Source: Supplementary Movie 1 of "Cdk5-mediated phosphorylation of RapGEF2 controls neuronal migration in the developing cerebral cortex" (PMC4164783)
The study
The authors ask what the protein RapGEF2, an activator of the small GTPase Rap1, and the kinase Cdk5 do in newborn neurons of the developing mouse cerebral cortex. They introduce plasmids into embryonic brains by in utero electroporation and follow the labelled cells in fixed sections and living slices.

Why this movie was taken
It is the control, to be compared with a matching movie of RapGEF2 knockdown. Embryonic day 14 mouse (ICR) brains were co-electroporated with the empty pSUPER vector and a GFP plasmid; no gene is knocked down. At embryonic day 16 the brains were cut into 300 µm coronal slices, cultured and imaged by confocal microscopy with a 10x objective. Green is GFP, which marks electroporated cells and their processes; unlabelled cells are dark. Single panel, no labels, clock or scale bar in the frames shown. Images are stated to be every 15 min for 13 h; the file has 46 frames, fewer than this implies, so exact frame times are unsure.

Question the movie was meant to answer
How do control labelled cells behave over time, in shape and position, in the living slice?

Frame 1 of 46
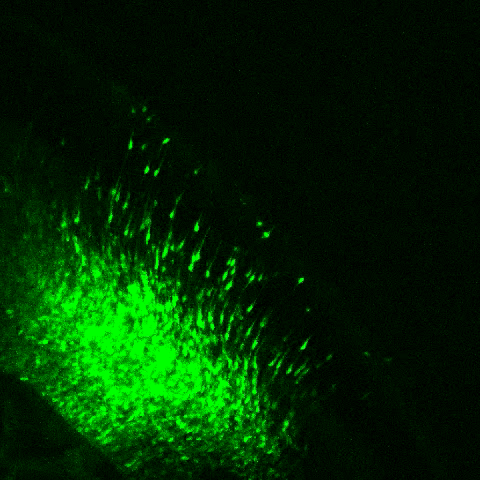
The embryonic cortex builds its layers by sending newborn neurons outward from the ventricle, and two days after electroporation this slice holds labelled cells at successive stages of that journey. The plasmids enter progenitors lining the ventricle, the dark cavity beside the labelled tissue, so GFP marks those cells and their progeny. From other work, newborn neurons pause as multipolar cells in the subventricular and intermediate zones, then become bipolar and climb radial glial fibres, extending a leading process and pulling the nucleus after it. Rap1 helps drive this transition, partly by keeping N-cadherin at the cell surface; RapGEF2 and Cdk5 are being tested as its upstream regulators. With the empty vector, that pathway should be intact, so this slice sets the normal baseline.

Most labelled cells still crowd a band above the ventricular surface, probably the subventricular and lower intermediate zones, too dense here to resolve multipolar shapes. Beyond it, scattered neurons have spindle-shaped bodies aligned radially, many with a thin process pointing toward the pia, as expected of bipolar migrating cells. A few already lie near the faint outer margin. The multipolar-to-bipolar transition has therefore probably begun in a minority of cells; one frame cannot show which are moving.

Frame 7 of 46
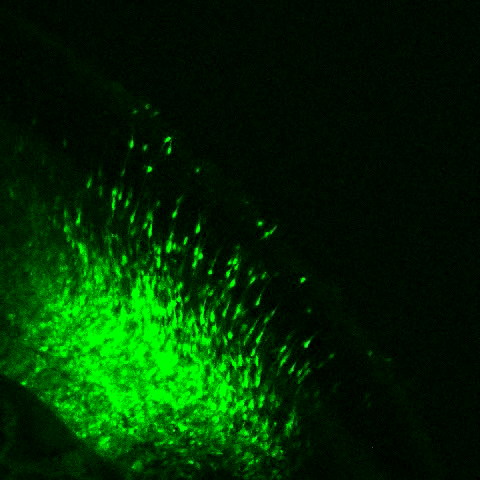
Locomotion in the outer cortex is stepwise and not synchronised between neighbours. Of two neurons lying side by side below the outer margin, one holds its place for the first few frames, then advances several body lengths toward the pia and stops just beneath a cell already there; its partner barely moves. This stop-and-go advance fits nucleokinesis: in other work, the leading process extends first, the centrosome moves into it, and dynein on microtubules, with actomyosin contraction at the rear, brings the nucleus forward in jumps. None of that machinery is labelled here.

Several bipolar neurons nearer the labelled band move outward more modestly, while many others shift no more than the slight drift of the slice. A cell near the margin stretches toward the pia with little movement of its body, perhaps exploring before its next step. At the band's outer edge, more radially aligned spindles stand out, suggesting cells are leaving, though a small tissue or focus shift could contribute.

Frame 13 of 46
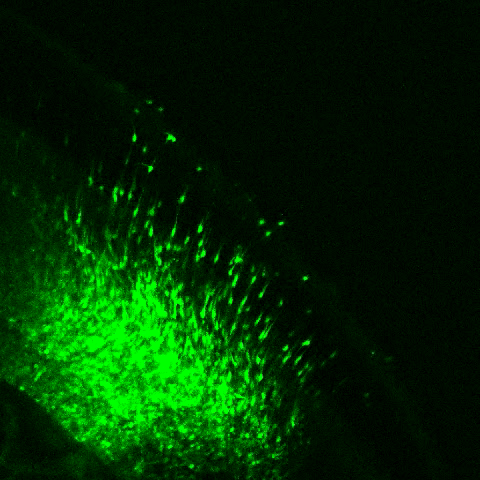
Bipolar neurons in the outer cortex keep moving by bursts, and one now shows the order of events in a step. Midway between the labelled band and the margin, a neuron has carried a swelling in its leading process ahead of a nearly still soma; the soma then advances about two body lengths into that place. In other work, such a swelling forms before the nucleus enters it, and blocking Cdk5 suppresses it (PMC5532600), though here a faint overlapping cell could mimic it. A thin line now joins this neuron to one climbing below, and could be the first cell's trailing process or the second's leading process. Several neighbours have hardly moved.

Just below the margin, the neuron that had stopped beneath another closes the gap and abuts it. The pair puts out a process along the border, and the partner that barely moved extends a sideways process of its own. These may be arriving neurons branching, or simply exploring; no dendrite marker is present. The cell I described as stretching resolves into two bodies, one moving toward the pia and one staying behind; they were probably two overlapping cells, though a division cannot be excluded.

The main band stays in place. At its outer edge some cells lie obliquely or curve sideways, perhaps not yet committed to radial migration.

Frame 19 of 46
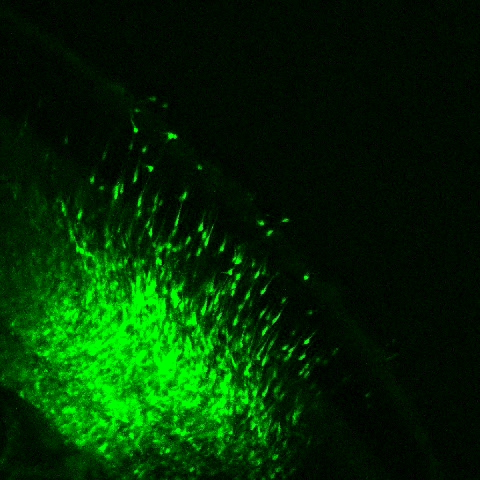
Migrating neurons keep advancing toward the pia, and one is linked to the outer margin by a long leading process. Its body creeps outward by about one cell length while the process reaches the faint border zone. This could be early terminal translocation, in which, from other work, a process anchored in the marginal zone draws the soma up without glial climbing; the Reelin-Rap1 pathway supports that anchoring through integrin and N-cadherin (PMC5410752). That move is described as rapid, whereas this soma creeps steadily, and anchorage isn't visible, so slow locomotion remains possible.

Deeper, the neuron that stepped forward earlier nearly pauses, while the one below it stretches and climbs by about one body length along the line joining them. That line is therefore at least partly the follower's leading process, and the two may share a path.

Neurons at the margin keep their depth but not their arrangement: in the abutting pair, the lower body swings round to lie beside the upper, and its processes persist. The partner below holds its place and keeps its sideways process, now shorter. By contrast, a few isolated cells at the outermost edge shift slowly outward past their stationary neighbours.

Just beyond the band, a cell that was drawn out radially at the start of this interval puts out a sideways process, so some neurons may still probe laterally, though overlapping cells could mimic this. The main band keeps its position.

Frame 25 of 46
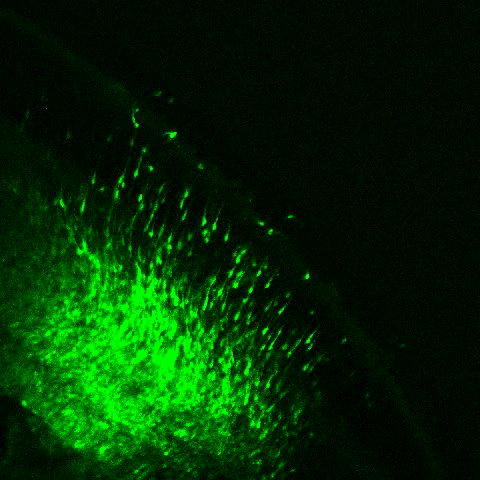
Neurons climbing below others are now catching up with them. The follower midway in the cortex advances about two body lengths and ends directly beneath the neuron that had stepped ahead, and the thin line that joined them is no longer visible as the gap closes. This supports reading the line as mainly the follower's leading process. A shared glial fibre could guide both, but no fibre is labelled. Several other neurons advance by roughly one to two body lengths, while some hardly move.

Just beyond the band, the cell with the sideways process keeps it for most of the interval, but by the end it is gone and the cell is again slender and aligned toward the pia. Since it was radially drawn out before, this is better read as a side branch tried and withdrawn than as a full multipolar-to-bipolar conversion, although retraction of side processes is part of the transition Rap1 supports.

The neuron linked to the margin edges its soma outward as its process becomes shorter and thicker, with the tip near the same place. This favours terminal translocation, but a second cell near that tip leaves anchorage uncertain.

Most cells at the margin remain there. A few isolated outermost cells, however, now lie beyond the faint border. Normal neurons stop beneath the marginal zone, so these may be cells or debris escaping at the cut tissue's edge, or another cell type. Most of the main band has yet to leave.

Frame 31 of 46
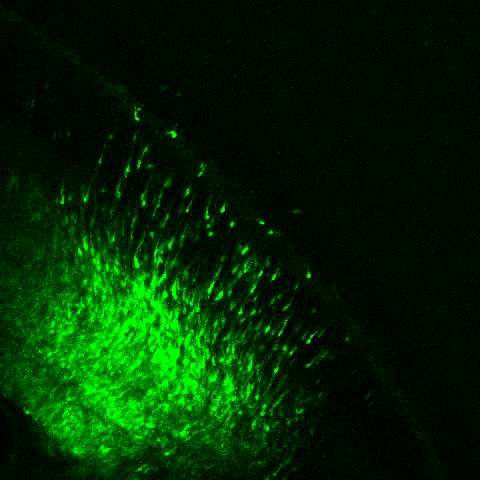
A second neuron now reaches the margin in a fast step. Below a round cell at the border, what had been one elongated profile sends a thin process up to that cell, then separates in two: the upper body sprints outward about two body lengths within about three frames and abuts the round cell, while the lower stays behind. The joined profile under the margin is therefore two neurons, as with the earlier pair. Two stacked neurons fit this best, though a division just before the sprint cannot be excluded.

Other locomoting neurons extend processes and advance somata at different times. Below the margin, two neighbouring bipolar neurons move outward by about one body length, and one shortens the stretch of leading process between its soma and a stationary round cell ahead. Elsewhere, a cell lengthens its process toward the pia while its soma hardly moves, probably preparing its next advance.

The neuron linked to the margin draws its soma still closer as the gap to its tip narrows, again favouring terminal translocation. The outermost cells beyond the border keep drifting away and fade, while the marginal neurons hold position.

At the band's outer edge, an oblique strand loosens into separate cells and more radial spindles stand clear, consistent with continued recruitment. Most of the band still remains behind.

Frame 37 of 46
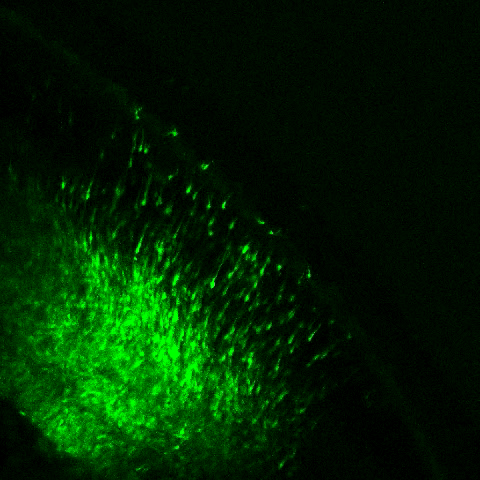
Recruitment into radial migration is now visible within the labelled band's outer part. A dense clump there loosens into slender strands pointing toward the pia, probably as multipolar cells become bipolar and leave. The inner band also looks fainter, but the whole slice is dimming through focus change or bleaching, so that alone doesn't show cells have departed.

Farther out, the neuron that was closing on a stationary round cell climbs about two body lengths and draws up beside it, with a process still pointing toward the pia. A neuron can thus come level with one ahead rather than stop behind it. In other work, later-born neurons pass earlier ones at the top of the cortical plate; passing is not shown here, and birth order is unknown.

Just beyond the band, a neuron advances its soma gradually into the stretch its leading process occupied, leaving a small bead behind, perhaps on its trailing process. A nearby neuron has a rounded soma with a long process toward the pia, while its body gains little ground, as expected before nucleokinesis.

The elongated profile under the margin becomes compact with a short process slanting along the border. This is the recent arrival drawing level with the round cell, two neurons packed together rather than one changing shape. Other marginal cells hold position, strengthening the view that they have arrived.

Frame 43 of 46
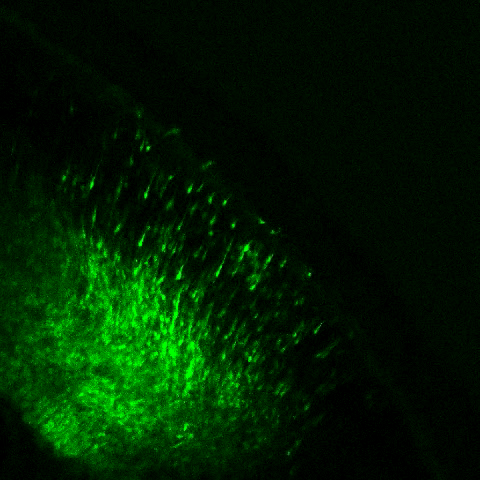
Somal advance now follows process extension in a neuron just beyond the band. The cell that held a rounded soma beneath a long leading process moves outward by about one body length and becomes slimmer. Its leading process reaches farther too, so extension and soma movement overlap here, with little gain at first and more toward the end. This supports reading the earlier shape as a stage before nucleokinesis. The neuron that left a bead behind also moves on, while the bead stays where it was and dims, so the gap between them roughly doubles. That fits a varicosity on a fixed trailing process, though the process is not visible and the bead could be a detached fragment or another cell.

Several other bipolar neurons advance while some cells beneath the margin stay almost fixed, so slice drift cannot explain it.

At the band's outer edge, the clump thins further and a long radial strand, perhaps more than one cell, stands clearer, consistent with continued recruitment. Two marginal profiles, each formed earlier by a neuron and a later arrival, become elongated along the border. Early dendrites are possible, but they also dim strongly, as does the whole slice, so focus change or two overlapping bodies could explain the shape.

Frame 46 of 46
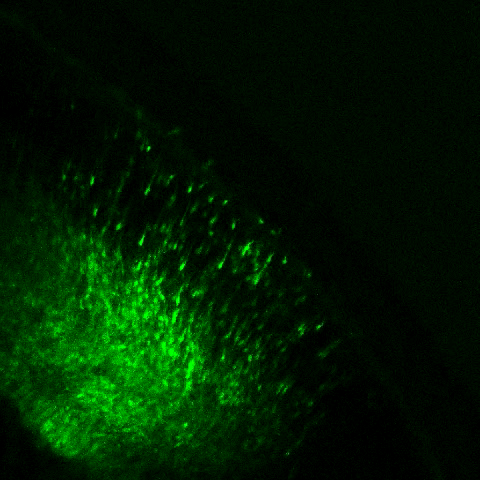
Neurons leaving the band also appear to follow one another along shared radial paths, as pairs farther out did earlier. The long strand at its outer edge resolves into two slender bodies, one behind the other. Two cells climbing the same glial fibre would produce this arrangement, though the fibre is unlabelled.

Just beyond the band, a bipolar neuron moves its soma outward by about one body length. A neighbour with a long leading process advances slightly less: its process tip stays nearly fixed while the soma shortens the distance to it, as expected when nucleokinesis follows extension. Another neuron at similar depth hardly moves, so steps remain unsynchronised.

Cells under the margin hold position, and the two elongated profiles fade further, leaving early dendrites unproven. At the end of this control movie, neurons are still leaving and advancing radially, while most of the band remains behind. Rap1 activity itself was never reported by GFP.

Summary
Cortical progenitors at the ventricle produce neurons that, from other work, pause as multipolar cells, become bipolar and climb radial glia toward the pia. GFP marks this lineage but reports no Rap1 activity. Times are approximate because 46 frames could span about 11 to 13 h.

At the start, most labelled cells crowd the deep band, with scattered radial spindles beyond it. By frame 13 (about 3–3.5 h), individual neurons have moved outward in bursts; one climbs to abut a cell at the margin, and another moves its soma into a swelling of its leading process. Around frame 25 (6–7 h), more cells beyond the band are radially aligned, a follower has caught up with the neuron ahead, and one neuron has drawn its soma toward a nearly fixed process tip at the margin. By frame 31 a second neuron has sprinted to the margin. By frame 37 (9–10.5 h), the band's outer edge has loosened into radial strands. Distinct cell profiles in a strip of the outer cortex just below the margin roughly triple, from about 17 at frame 1 to about 49 at frame 37, although the signal is falling. Many cells remain in the band, and late dimming means its fading doesn't measure departure.

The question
Control neurons mostly adopt or hold a slender, radially aligned bipolar shape and advance toward the pia in unsynchronised steps, with process extension often preceding somal movement. Position is answered clearly in the outer cortex: compare frames 1, 13, 25 and 37, where neurons move outward relative to nearly fixed marginal cells. Shape is clear for isolated cells, as in frames 37 to 46, when a rounded soma with a long leading process becomes slimmer and advances. Multipolar-to-bipolar conversion is only suggested: the best single cell (frames 13–25) was already radially drawn out before it made and withdrew a side branch, and crowding hides the rest. The study's close-up control movie shows a multipolar neuron extending and withdrawing processes before one radial process dominates. In the matching RapGEF2 knockdown movie, the dense band stays deep and only a few labelled cells lie in the outer cortex throughout, so the outward stream seen here is the main contrast.

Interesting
Neurons repeatedly catch up with one ahead on the same radial line: to the margin in frames 3–11 and 28–31, midway in the cortex in frames 13–25, beside a stationary cell in frames 25–37, and in tandem at the band in frame 46. A shared glial fibre or adhesion between neurons could cause this. Confidence is high for the approach, low for the cause, since projection could align cells. Nestin labelling with sparse two-colour electroporation would show whether they share a fibre.

A few isolated outermost cells cross the faint border (by frame 25) and fade by about frame 33–37, moving about three to four body lengths while marginal neighbours shift less than one. One cell does likewise in the knockdown movie, so this is not peculiar to the control. Confidence in the displacement is high, in identity low: neurons leaving through damaged pia, debris or another cell type. Laminin staining with neuronal and microglial markers, plus z-stacks, would test this.

One neuron's soma approaches a margin-linked process whose tip hardly moves (frames 19–31), suggesting an anchored process pulls it outward. Confidence is high for the shortening, lower for anchorage, because another cell lies near the tip, and for terminal translocation, because the soma creeps where other work describes rapid movement (PMC5410752). High-magnification imaging with N-cadherin and a centrosome marker, and laser cutting of the process, would test whether it pulls.

